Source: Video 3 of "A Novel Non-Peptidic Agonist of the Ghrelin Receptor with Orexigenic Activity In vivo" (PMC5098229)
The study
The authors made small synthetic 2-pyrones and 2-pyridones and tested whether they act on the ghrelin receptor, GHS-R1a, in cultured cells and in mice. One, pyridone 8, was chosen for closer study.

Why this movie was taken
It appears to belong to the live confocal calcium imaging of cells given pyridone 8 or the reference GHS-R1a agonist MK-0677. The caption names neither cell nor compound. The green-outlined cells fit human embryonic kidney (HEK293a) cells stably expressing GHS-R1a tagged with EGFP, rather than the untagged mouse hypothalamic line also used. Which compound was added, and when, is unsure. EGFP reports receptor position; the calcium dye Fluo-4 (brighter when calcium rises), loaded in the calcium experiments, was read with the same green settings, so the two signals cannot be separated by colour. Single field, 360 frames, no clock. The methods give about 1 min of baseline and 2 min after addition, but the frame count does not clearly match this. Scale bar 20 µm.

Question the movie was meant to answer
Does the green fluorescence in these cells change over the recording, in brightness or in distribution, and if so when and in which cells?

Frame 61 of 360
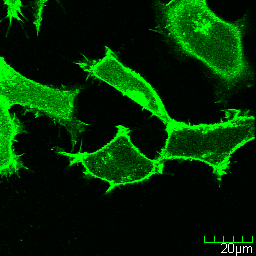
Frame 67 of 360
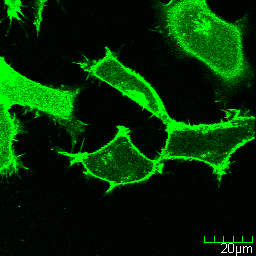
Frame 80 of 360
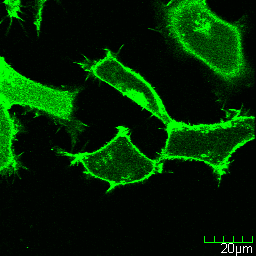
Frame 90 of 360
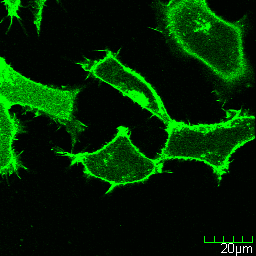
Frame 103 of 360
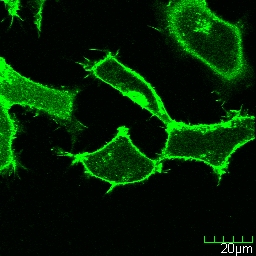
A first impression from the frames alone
Four cells, some not touching, begin a diffuse interior rise almost together, then peak and recover on separate schedules. Seen: the interiors start to brighten within a few frames of each other near frames 55-61. The elongated cell peaks near 61, the large cell near 67-72 and the left cell near 70. The elongated and large cells recover by about 90, the left cell only by about 120-130. Rims and clusters stay in place. Known: Gq-IP3 calcium release has this form, and Fluo-4 would report it as a diffuse interior rise. Inference: the shared onset in separated cells suggests a common trigger in the medium (agonist, ATP or flow), and the spread in recovery suggests each cell differs in release, entry or pumping.

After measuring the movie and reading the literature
Neighbouring cells flash together but recover at different speeds
In one field, three of six measured cells brighten inside within about four frames of each other and recover at different speeds, which looks like an ordinary uneven calcium response, although the shared cause was not tested.

What could not be tested comes first. The movie names no compound, marks no addition and has no vehicle partner, so the cause of the shared rise and the reason for unequal recovery are inference. The one available test, clustering against chance, came out only moderately in favour: 1.3% for any three of the four active cells anywhere in the file, 2.5% within the first 120-frame run, and 5-11% with a wider window.

The rise itself is real. In three of six measured cells the interior brightens, including the nuclear area of the large cell, while rims, background and position hardly change. Fluo-4 was read in the EGFP channel, so cytosolic calcium is the simplest reading. Mid-rises are at frames 57.8 (elongated), 61.8 (large) and 62.1 (left), with peaks at 61, 71 and 70. The cells fall to half in about 16, 10 and 25 frames. The left cell's slowness is not due to clipped pixels.

Several measurements narrow the original claim. The cell below the left one fires at 19-27 and shows only a small second hump at 62. The bottom and right cells have no steep event although they join the elongated cell in plane. About a fifth of each rise is a slow creep before the steep part. Later transients, at about 265, 271 and 320, are scattered. The file also breaks at 120|121 and 240|241, with missing frames at each; it is probably three joined 120-frame runs, so 'recovered by 120-130' is not a reliable duration.

A shared stimulus remains the likeliest account, at about 60%. The large cell rises with the left one though about 9-10 um from its nearest neighbour in plane. Near-synchronous rises appear in 3 of 3 other movies: 20 of 26, 12 of 14 and 11 of 14 regions. In Video 2, twelve regions fall to half anywhere from frame 39 to 119. Coinciding oscillations (about 20%) and released ATP or contact (about 15%) are not excluded.

Fig 5A plots only mean fluorescence, and no single-cell timing was found in the text read; no SI document was available. Unequal latency and decay after one stimulus is already documented for ATP in several hundred cells (PMC5199124), and mixed transient and oscillating responses in HEK293 cells (PMC4580325). Nothing is new in kind. What is useful is the correction from four cells to three and the warning about the breaks.

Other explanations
1) Independent oscillations (spontaneous, or under agonist already present) that coincide: for, lower-left at 19-27, scattered events at 265/271/320, chance figure 1.3-2.5%, up to 11% with a wider window; against, three onsets within 4.4 frames. About 20%.
2) Paracrine (ATP) or contact spread: for, the lower-left cell fires first and the elongated cell leads by 4 frames; against, 2 of 2 cells joined to the elongated cell in plane barely respond, and the large cell rises with the left one. Haze and thin processes make in-plane gaps threshold-dependent (left to elongated 1.7-5 um; large 0.8 um at the lowest threshold). ATP untested. About 15%.
3) Flow or pipetting: a form of common trigger, untested; no jolt or focus jump at 50-65.
4) Focus, drift, lamp or display: background, position and rims unchanged, timing differs by cell; about 3%. Real focus jumps occur in Video 2 near frames 7-13.
5) Receptor internalisation: diffuse, reversible, includes the nuclear area; about 2%.
6) Clipping or splice creating the slow left recovery: clipping excluded; most of the decay is before frame 121, but its end is not.

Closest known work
Nearest: PMC5199124 (opened, passages): single-cell calcium responses to ATP vary widely in latency, time to peak and time to fall to half after one shared stimulus. Same: the measures and the unequal recovery. Differs: ATP, several hundred cells, known stimulus time. Left as new: nothing in kind, only that 3 cells in this GHS-R1a field show it.
PMC4580325 (opened, passages): HEK293 cells given ATP show transient, sustained or oscillating calcium depending on density. Differs: ATP, fura-2.
PMC6032407 (opened, passages): overlapping work from the same line of study, same cell line and confocal calcium imaging, with quinolones and MK-0677; the passages read give average responses and refer to videos.
PMC5855233 (opened, passages): GPCR calcium imaging in HEK293 arrays; varied expression between cells, nothing closer in the passages read.
PMC12341962 (not opened, abstract opening only): calcium oscillations in HEK293 cells lacking store-operated entry.

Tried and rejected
Drift, focus and bleaching as the cause; clipping as the cause of the slow left recovery; duplicated frames. Logistic onsets for the lower-left, right and bottom cells did not fit. A per-pixel timing map showed no clear travelling front. The first chance figure, 0.2% for three hand-picked cells, and its four-cell version (0.015%) are withdrawn as evidence: they use a window set after the fact, and the lower-left onset could not be fitted. Automatic regions for Video 2 caught bright clusters and focus jumps and were replaced by hand-placed ones after frame 13. A check stopped on an error; its large-cell part was finished in a check. The compound and addition time could not be recovered.

